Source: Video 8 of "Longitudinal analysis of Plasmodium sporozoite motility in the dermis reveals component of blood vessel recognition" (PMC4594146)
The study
The authors inject Plasmodium berghei sporozoites, the malaria stage that mosquitoes deposit in skin, into the ear of anaesthetised mice. They film them by spinning-disk microscopy to study how they move in the dermis and interact with its vessels, comparing control parasites with surface-protein mutants.

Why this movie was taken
It shows control (wild-type) sporozoites in an ear whose blood vessels were not labelled; other movies add a fluorescent anti-CD31 antibody to show vessels. Single panel: sporozoites express mCherry (red). Vessels have no marker here. Filming began 10 min after injection and lasted about 4 min, at roughly one frame per second; the printed clock (min:s) runs 00:00 to 03:59. Each frame is a projection of 3-5 planes spanning 30-50 µm depth. No scale bar; the full imaging field is about 500 x 500 µm, but whether this movie is cropped is not stated. White boxes were added by the authors to mark places of interest.

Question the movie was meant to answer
How do individual sporozoites behave in the skin over these minutes, particularly at any boxed place, and does their movement change?

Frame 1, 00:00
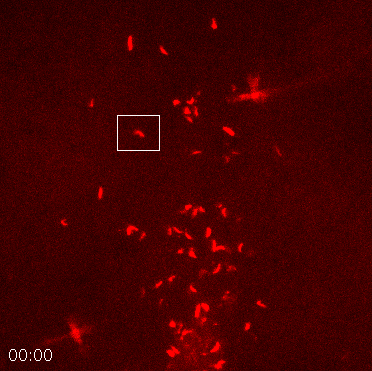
Each small curved body is a *Plasmodium berghei* sporozoite, a crescent-shaped cell about 10-15 µm long filled with mCherry, lying in the dermis of a mouse ear. From other work, sporozoites glide without changing shape much. Surface adhesins such as TRAP span the plasma membrane, bind the surroundings outside and couple to a short-filament actin-myosin motor inside, so moving adhesins rearward drives the cell forward at around 1-2 µm/s. In skin this lets them leave the deposit and search for blood vessels; those that enter the blood can reach the liver, while others enter lymphatics or stay behind. The movie asks how single wild-type parasites move through this tissue and whether their movement changes near structures such as vessels, which carry no marker here.

Ten minutes after injection, dozens of sporozoites are crowded in the lower centre around a hazy glow, probably the injection site, while others lie singly well away from it, consistent with dispersal by gliding or by the injected fluid. Their long axes point in many directions, so they show no shared heading. The boxed parasite is isolated and gently bent. The two large branched signals are too big to be sporozoites and are probably autofluorescent skin structures. One frame cannot show which parasites are moving.

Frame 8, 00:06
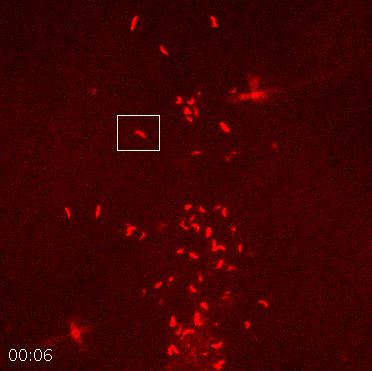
Some sporozoites are actively gliding while others nearby barely move, so in this interval motility differs from cell to cell. In six seconds one isolated parasite near the top and another left of the main group each advance about one body length along their long axis, roughly 2 µm/s if a cell is 10-15 µm long. They travel in opposite directions while the branched skin structures stay put, which argues against tissue drift or a common fluid flow and fits self-propulsion by the adhesin-linked actomyosin motor.

The leftmost parasite swings from a tight bend to a straighter pose as it advances, probably turning around dermal obstacles or simply rotating its curved body in three dimensions. Another, above and left of the box, advances and dims, probably gliding out of the imaged depth. Within the crowd, several cells shift and reorient but many hold position, perhaps paused, confined or non-motile. The boxed sporozoite moves only slightly; nothing yet shows what is holding it there.

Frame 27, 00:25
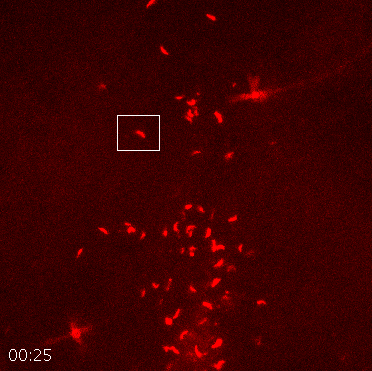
Two sporozoites left of the main group show how freely a gliding parasite can move and turn in the dermis. The outer one first advances a short way, then bends tightly, makes a U-turn and heads back toward the crowd. Its neighbour keeps going the other way, so their paths cross. Each covers roughly four body lengths in 19 s, about 2-3 µm/s. Both dim near 00:15 and brighten again, so they probably dipped to the edge of the imaged depth and returned, perhaps passing around matrix fibres. The turn needs no outside signal, since a curved cell driven along its own axis tends to follow curved paths.

The parasite near the top also arcs, but more slowly, as it leaves the field. In the crowd, several cells bend and reorient with little net travel, perhaps gliding in tight loops or hemmed in by tissue. The boxed sporozoite keeps its place and pose throughout, so it is paused or non-motile so far, with no sign of why.

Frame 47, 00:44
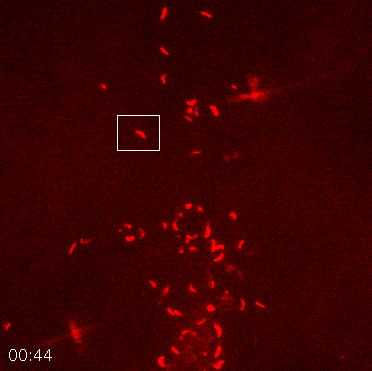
Gliding sporozoites keep doubling back, so their speed buys local search more than escape. Of the left pair, the one heading for the crowd turns away again and then curls into a hook, while its partner slows near 00:35, reverses and returns almost along its outward path. A parasite also re-enters at the top edge, probably the one that left there earlier.

Motility also switches within a single cell. A sporozoite at the edge of the small upper cluster creeps only about half a body length from 00:28 to 00:38, then glides off just over one body length in about 5 s, so a nearly stationary parasite may only be pausing, perhaps until its adhesions release.

In the crowd, several parasites now arc around an empty centre, and a smaller group to its left curves similarly. They may be gliding around an unlabelled structure such as a hair follicle or vessel, though chance spacing is possible. The boxed sporozoite still makes no net progress.

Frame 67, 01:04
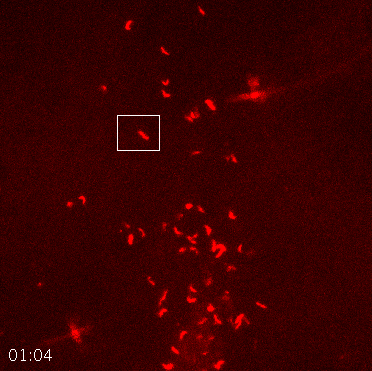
The free gliders still move fast, but they travel together only briefly. The left pair, which had been doubling back separately, now heads the same way side by side for about four body lengths in 20 s (roughly 2-3 µm/s), nearly touching at 00:57 before separating again. A shared tissue channel could align them, but so could chance. The parasite at the top turns sideways and glides, then slows and curls after 00:57.

Another member of the small upper cluster leaves and stops beside a lone parasite about two body lengths away, so these clustered cells are not all immobilised. Many others in the crowd keep bending and looping nearly in place, which fits continued motor activity with little net travel.

My idea of a solid structure inside the crowd's ring is weakened: a curved sporozoite lies across its centre from 00:51 to 00:57, before the centre clears again, although it could be at another depth. The boxed parasite straightens and creeps by a fraction of its length, so it may not be completely immobile.

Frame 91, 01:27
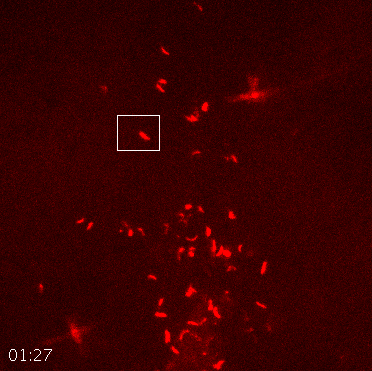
The sporozoites keep dispersing as independent cells, and some now leave crowded spots. At the lower right of the main group, overlapping parasites separate: one glides toward the top of the field for about four to five body lengths in 23 s, probably 2-3 µm/s, while a neighbour crosses into the haze on the left. Their divergence fits self-propulsion rather than flow. The first passes right beside a lone parasite that keeps its place but is not at rest: it runs through straight, compact and bent poses and returns to the first in about 20 s, as if turning on the spot. Close contact thus neither halts the glider nor pulls this cell along, and staying put need not mean a silent motor.

The left pair stays local: the cells meet, part, and converge again after the outer one loops back. The curled parasite at the top straightens and glides out of the field by 01:23, so its slowing was temporary.

Inside the ring, several cells still bend and swap places, but several along its upper and right edge hold still throughout. This further weakens my idea of parasites gliding around a structure. The boxed sporozoite again makes almost no progress.

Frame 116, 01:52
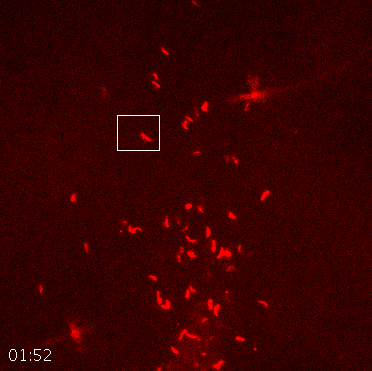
Inside the crowd's ring, sporozoites are circling on tight, repeated tracks, not simply wriggling. A curved parasite low in the ring has the same place and pose at 01:27, 01:39 and 01:52, and between these times it can be followed up one side, over the top and down the other. Each lap takes about 13 s; at about 2 µm/s that is about 25 µm, roughly two body lengths. This is full motor activity with no net travel, set by cell curvature or by something small they coil around. In other work sporozoites often circle around dermal blood vessels [PMC8033530], but none is marked here.

By contrast, the glider at the group's right edge keeps a nearly straight course for about five body lengths (2-3 µm/s), veering only at the end. The left pair splits: one arcs away and turns back, while the other slows to about a third or less of its earlier speed. Below the ring, one parasite glides into two others and they bend over one another. The boxed sporozoite still barely creeps.

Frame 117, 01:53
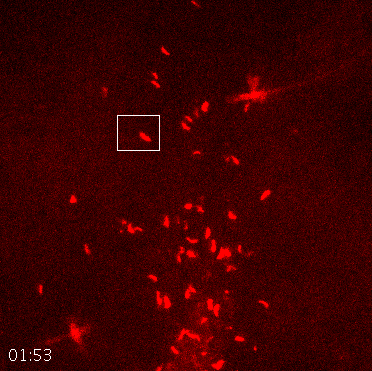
One second is too short for much travel, but one sporozoite below and left of the ring clearly changes pose. It was folded into a hook against its neighbour and is now straighter and upright beside it, while the neighbour stays put. The body probably swung out of its bend, with its leading end advancing up to about half a body length. That is more than steady gliding at 2-3 µm/s would give, so elastic unbending as an adhesion let go may have added to the motor's push, though rotation in depth could look similar.

The curved parasite in the upper cluster also straightens without leaving its place. The outer cell of the left pair looks more compact, perhaps turning or tilting in depth, and its partner barely advances. Most other sporozoites, including the boxed one, hold position. The whole field is brighter here, so the parasites' thicker outlines are not swelling.

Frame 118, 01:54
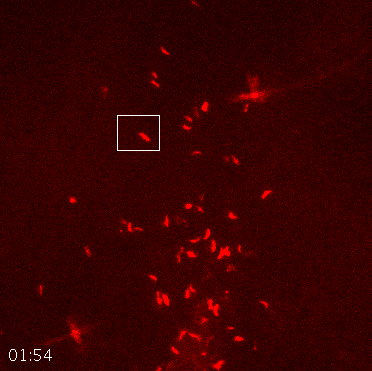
The sporozoites inside the ring keep bending in step with their gliding. The upper one swings from nearly straight to a clear crescent, and its neighbour lifts one end toward it, leaving the two almost touching. Each changes by only a fraction of a body length, which fits the tight circling inferred earlier, though tilting in depth could contribute.

Below and left of the ring, the parasite that unfolded a second ago shifts slightly upward while its neighbour stays put, so this second's movement needs no more than ordinary motor-driven gliding. The curved member of the upper cluster bends again, so its straightening was brief and not the start of an escape.

The gliders at the left and right of the group advance only a few micrometres, and the boxed cell makes no progress. Parasites look thinner because the whole field has dimmed again.

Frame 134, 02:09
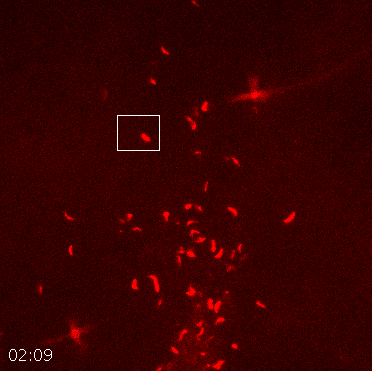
The sporozoites keep reaching high speed without escaping, because their paths curve back. The glider at the group's right edge turns smoothly through most of a U-turn and heads back along the group, covering about four body lengths in 15 s (roughly 3 µm/s). Its veer at 01:52 was thus a prelude to turning. Unbroken speed fits a curved cell following its own bend better than a bounce off an obstacle.

Inside the ring, a dim parasite brightens by 01:57 and then travels nearly a full tight lap by 02:09, down one side, along the bottom and back up to the top. Other curved cells below it turn in a similar way, so local circling is common here and not one cell's habit.

The slowed member of the left pair resumes, making its own U-turn, so that slowing was a pause. Parasites in contact also part: one of the two below and left of the ring slides out about two body lengths, and an overlapping pair at the ring's right separates. Touching therefore does not trap them. The boxed cell still barely creeps.

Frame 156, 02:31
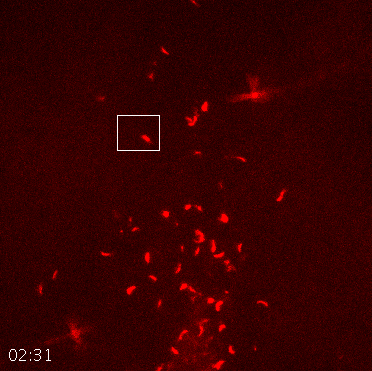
The sporozoites inside the ring are lapping in place: two curved cells, one in the middle and one below and left of it, share the same places and poses at 02:13 and 02:27, with other poses between. That 14 s repeat closely matches the 13 s laps seen earlier. A third cell, above them, can be followed all the way round in about 11 s, from an arch at 02:09 to the same arch at 02:20. Sustained gliding with no net travel is therefore seen directly, although the middle cells overlap too much to keep every identity.

The glider to the right of the group slows, curls nearly in place around 02:20, then departs on a new heading, covering over two body lengths in 11 s (about 2-3 µm/s). Unlike its earlier smooth U-turn, this turn costs speed, perhaps because tissue blocks its path or its adhesions must reset.

The left pair separates, one arcing toward the crowd and the other turning away. The unusually long parasite below and left of the ring was probably two overlapping cells, since two emerge by 02:24. The boxed sporozoite remains essentially stationary.

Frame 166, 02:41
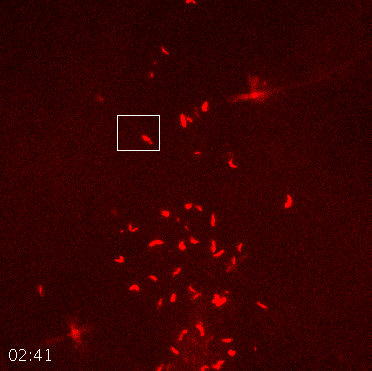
The most telling change is a switch in a single cell: a sporozoite at the left of the ring holds its place until about 02:36, then tilts and glides off by just over a body length by 02:41. Its surroundings look the same before and after, so its adhesions probably released on their own, though an unseen matrix contact could have given way.

Two gliders to the right of the crowd curve back again. The outer one bends into a hook at 02:34 and leaves almost opposite to its approach; the other dims, brightens and turns, as if dipping in depth. The inner member of the two cells far left fades within about 5 s with little sideways travel, so it probably dived out of the imaged layer while its neighbour stayed put.

Inside the ring, the curled cells uncoil and separate, while below it three overlap more tightly. The boxed sporozoite barely creeps.

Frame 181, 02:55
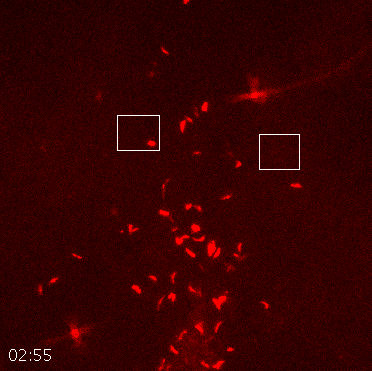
A sporozoite at the new box is carried off far faster than it could glide, probably by flow in an unlabelled vessel. It is a faint, out-of-focus body there from about 02:42 and hardly moves until 02:48. It slips out at the box's edge by 02:50, passes a curved parasite and reappears drawn out lengthwise by 02:52, then follows a smooth arc to just above the crowd by 02:55. It advances about one and a half body lengths each second, or 15-20 µm/s, some eight times the gliders' speed, and it is further along the arc each second, so two separate cells surfacing no longer explains it. Lengthwise transport at this speed fits blood better than lymph, in which sporozoites drift sideways slowly [PMC8033530].

The first boxed sporozoite finally shifts, by up to half a body length, and becomes compact, probably tilting in depth, possibly to start moving.

The newly released cell left of the ring keeps gliding for about three body lengths (2-3 µm/s). A cell reappears beside the far-left resting parasite, consistent with the dive I suggested. Inside the ring, curved cells gather and slide past one another, and a parasite on its right edge slides alongside its neighbour.

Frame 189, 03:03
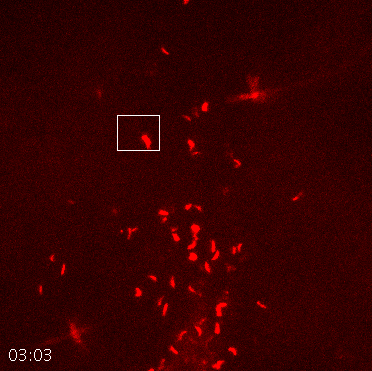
The sporozoite swept along from the second box comes to a sudden halt beside the crowd. It crosses a resting parasite at 02:56, lies just beyond it at 02:57, again about one and a half body lengths further on, and then stops. Over the next few seconds it shortens and creeps back toward the resting cell by over half a body length, about gliding speed. Fast transport, a halt and then a slow retreat fit a parasite that lodges in a small vessel or attaches to its wall and uses its own motor again, although tilting in depth could explain part of the shortening.

The first boxed sporozoite finally becomes active: it lengthens, pivots from nearly horizontal to steep and brightens, but moves back by at most half a body length, so it may still be anchored at one end. A member of the upper cluster glides just over one body length, then slows beside a resting cell. The right-hand glider turns almost in place, while a neighbour nearer the crowd fades, probably diving. Inside the ring, curved cells keep circling.

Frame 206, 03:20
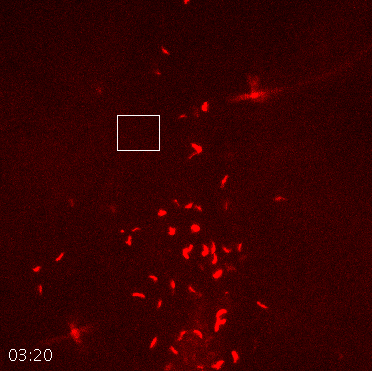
The first boxed sporozoite is swept out of its box, almost certainly by blood flow. It is in place at 03:03; at 03:04 a broken streak starts at the box's lower edge and runs about five body lengths to the crowd's upper left, and at 03:05 further pieces continue the line another seven or so body lengths. That is roughly 50-110 µm/s, about 30 times the gliders' speed. The breaks fit a cell moving on between successive image planes. Sudden acceleration and loss from view are how blood entry is recognised [PMC8033530], and the long near-stillness fits the slow movement other work finds close to invasion sites [PMC10205706]. The vessel itself is unmarked, so the wall crossing is inferred.

The streak passes through the spot where the cell from the second box had halted. That cell is gone by 03:06, when a second, fainter streak lies downstream, so it was probably dislodged by the same flow. The two routes would then join in one vessel.

Elsewhere gliding continues: the far-left pair meets and parts, curved cells keep bending in the ring, and a parasite below it that had been curled up glides away steadily for almost three body lengths.

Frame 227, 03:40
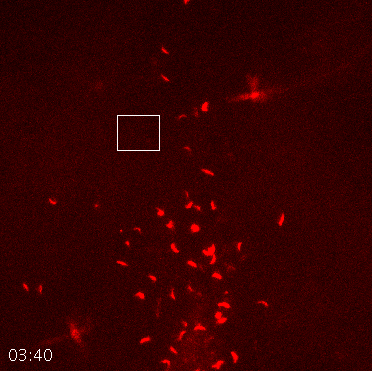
The sporozoites that stay in the tissue keep gliding, and the boxed place stays empty. No parasite returns there and no further streak appears, so the boxed cell's loss was lasting, as expected if flow carried it away.

One cell far left runs almost straight into the crowd, covering about five to six body lengths in 20 s (roughly 3-4 µm/s). Its partner lingers, then turns from about 03:30 and approaches the resting cell nearby.

Arrival also changes speed. A glider above the crowd travels about two body lengths by 03:30, then slows sharply at the crowd's upper edge, perhaps snagged on matrix or renewing adhesions. Conversely, one of two cells overlapping below the upper cluster leaves after 03:33, so that halt was reversible.

Inside the ring, cells gather by 03:30-03:33 and slide apart again. Two dim cells at the left and right brighten as they move, probably rising into the imaged layer.

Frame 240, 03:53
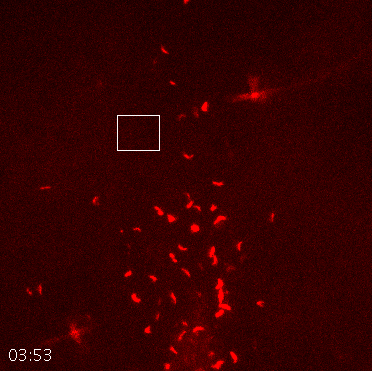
Sporozoites at the ring's right edge are separating from neighbours and gliding along a shared line. From a tight group of three, one slides free by 03:46 and travels about two and a half body lengths toward the top of the crowd. It is fastest until about 03:49 (roughly 3 µm/s or more), then nearly stops and bends, while its two former neighbours hold position. Lower down, an overlapping pair swings into facing crescents at 03:44. One cell then seems to slip past a resting parasite, so by 03:53 four lie almost end to end. This alignment may reflect a matrix fibre or vessel edge guiding them, but converging paths by chance could look similar.

Turning still limits escape elsewhere: the far-left outer cell loops back after 03:51, and the right-hand glider hooks nearly in place, then leaves dimmer, probably deeper. Above the crowd, one cell glides at only about half the usual speed. Inside the ring, cells keep bending and rearranging locally. The boxed place stays empty, which adds no new evidence about that parasite's fate.

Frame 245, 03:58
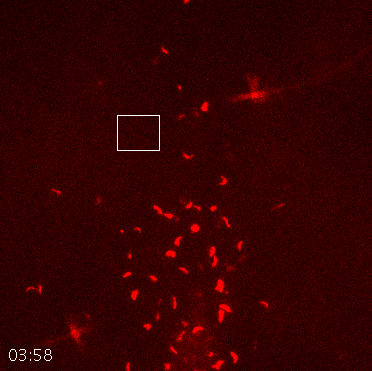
The line of parasites along the ring's right edge breaks up within seconds, so any guide holding them there acts only briefly, and chance alignment becomes more plausible. The second cell slides up alongside the uppermost until the two overlap in one compact mass by 03:56-03:58, while the lowest swings upright from 03:57.

Elsewhere, sporozoites keep turning. Above the crowd, one curls into a hook by 03:55 and stays there, whereas the crescent below it pivots through about a right angle with little net travel. Two cells inside the ring keep bending and changing places locally. The far-left outer cell still advances about one body length in 5 s (2-3 µm/s), but the cell ahead of it fades almost in place, probably diving. A dim parasite right of the crowd turns and heads away.

The boxed place remains empty. Near the film's end, wild-type sporozoites in the tissue show no general slowing. The clearest changes of movement remain the two cells carried off along paths that met beside the crowd, best explained by entry into unlabelled vessels.

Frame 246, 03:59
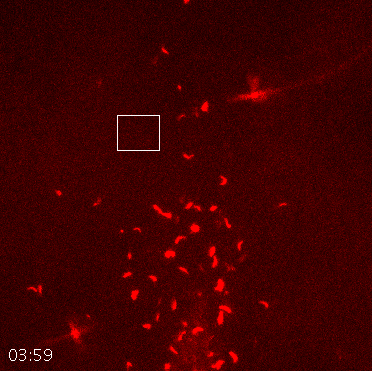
The sporozoites in the tissue are still gliding and flexing as the film ends, with only about one second's worth of travel. Inside the ring, the upper curved cell opens from a compact crescent into a bent rod with one thin end reaching sideways, while its stouter neighbour stays put. This fits another part of the tight local circling, although tilting in depth could contribute. The far-left outer cell shifts by only a few micrometres but looks much shorter, so it is probably turning or tipping in depth.

The fading cell ahead of it becomes clearer and more elongated again, so the dive I suggested was shallow or brief at most. Right of the crowd, the dim parasite advances by less than half a body length. Most others, including the compact mass at the ring's right edge, hold position.

The boxed place stays empty, which is consistent with the earlier inference of vessel entry but does not test it further.

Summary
Sporozoites glide by coupling surface adhesins to an internal actomyosin motor (known from other work), and their curved bodies tend to steer them along curved paths. From 00:00 many lay crowded near the probable injection site, with others scattered singly. Active cells glided at about 2-3 µm/s, assuming a 10-15 µm body, in independent directions while skin structures stayed fixed, which argues against drift. They often turned back, as the far-left pair did from 00:25 and a right-hand glider did at 02:09, so speed bought local search more than escape. Some cells lapped small loops in 11-14 s; others paused and restarted (00:38, 02:36). Two cells were carried off. One left the second box at 02:48-02:50, ran at 15-20 µm/s to the crowd's edge and halted at 02:57. The first boxed cell crept about one body length until 02:55, pivoted by 03:03, then shot away as a streak at 03:04-03:05 along a path through the halted cell, which was gone by 03:06. Gliding continued in the tissue to 03:59, without general slowing.

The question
The movie answers most of this. Individual wild-type sporozoites differ, and single cells change speed, turn, stop and restart (00:25-00:44, 02:31-02:41, 03:30-03:53). At both boxes movement changes abruptly. The first boxed cell goes from near-stillness to roughly 50-110 µm/s between 03:03 and 03:05, and the streak begins at its box. The second, a faint cell seen from about 02:42, leaves at some eight times gliding speed. Both routes meet beside the crowd, as if two small vessels joined. Sudden acceleration and loss from view is how blood-vessel entry is recognised, whereas lymphatic entry gives slow sideways drift [PMC8033530]. Transport is therefore seen; the vessel and the crossing of its wall are inferred, because no vessel is marked.

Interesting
1. Curved cells inside the crowd's ring circled small loops in 11-14 s. They may follow their own curvature or wind around something thin, such as a capillary. Sure of the looping, unsure of the cause. Test: faster volumetric tracking with CD31 and collagen imaging.

2. The cell from the second box stopped at 02:57, crept back at about gliding speed, then vanished as the first boxed cell swept past. It may have attached to the vessel wall and been torn off when flow rose or the other parasite passed. Fairly sure of the order, unsure of the cause. Test: label vessels and add a flow tracer, to see whether flow changes at 03:04.

3. Staying put had more than one form. A parasite near the top kept its place and pose throughout, so it could be dead, immature or trapped. One right of the crowd also kept its place but cycled through bent and straight poses about every 18 s, so its motor was active. Sure of the difference, not of its cause. Test: film longer with a viability or calcium reporter, and compare adhesin mutants.

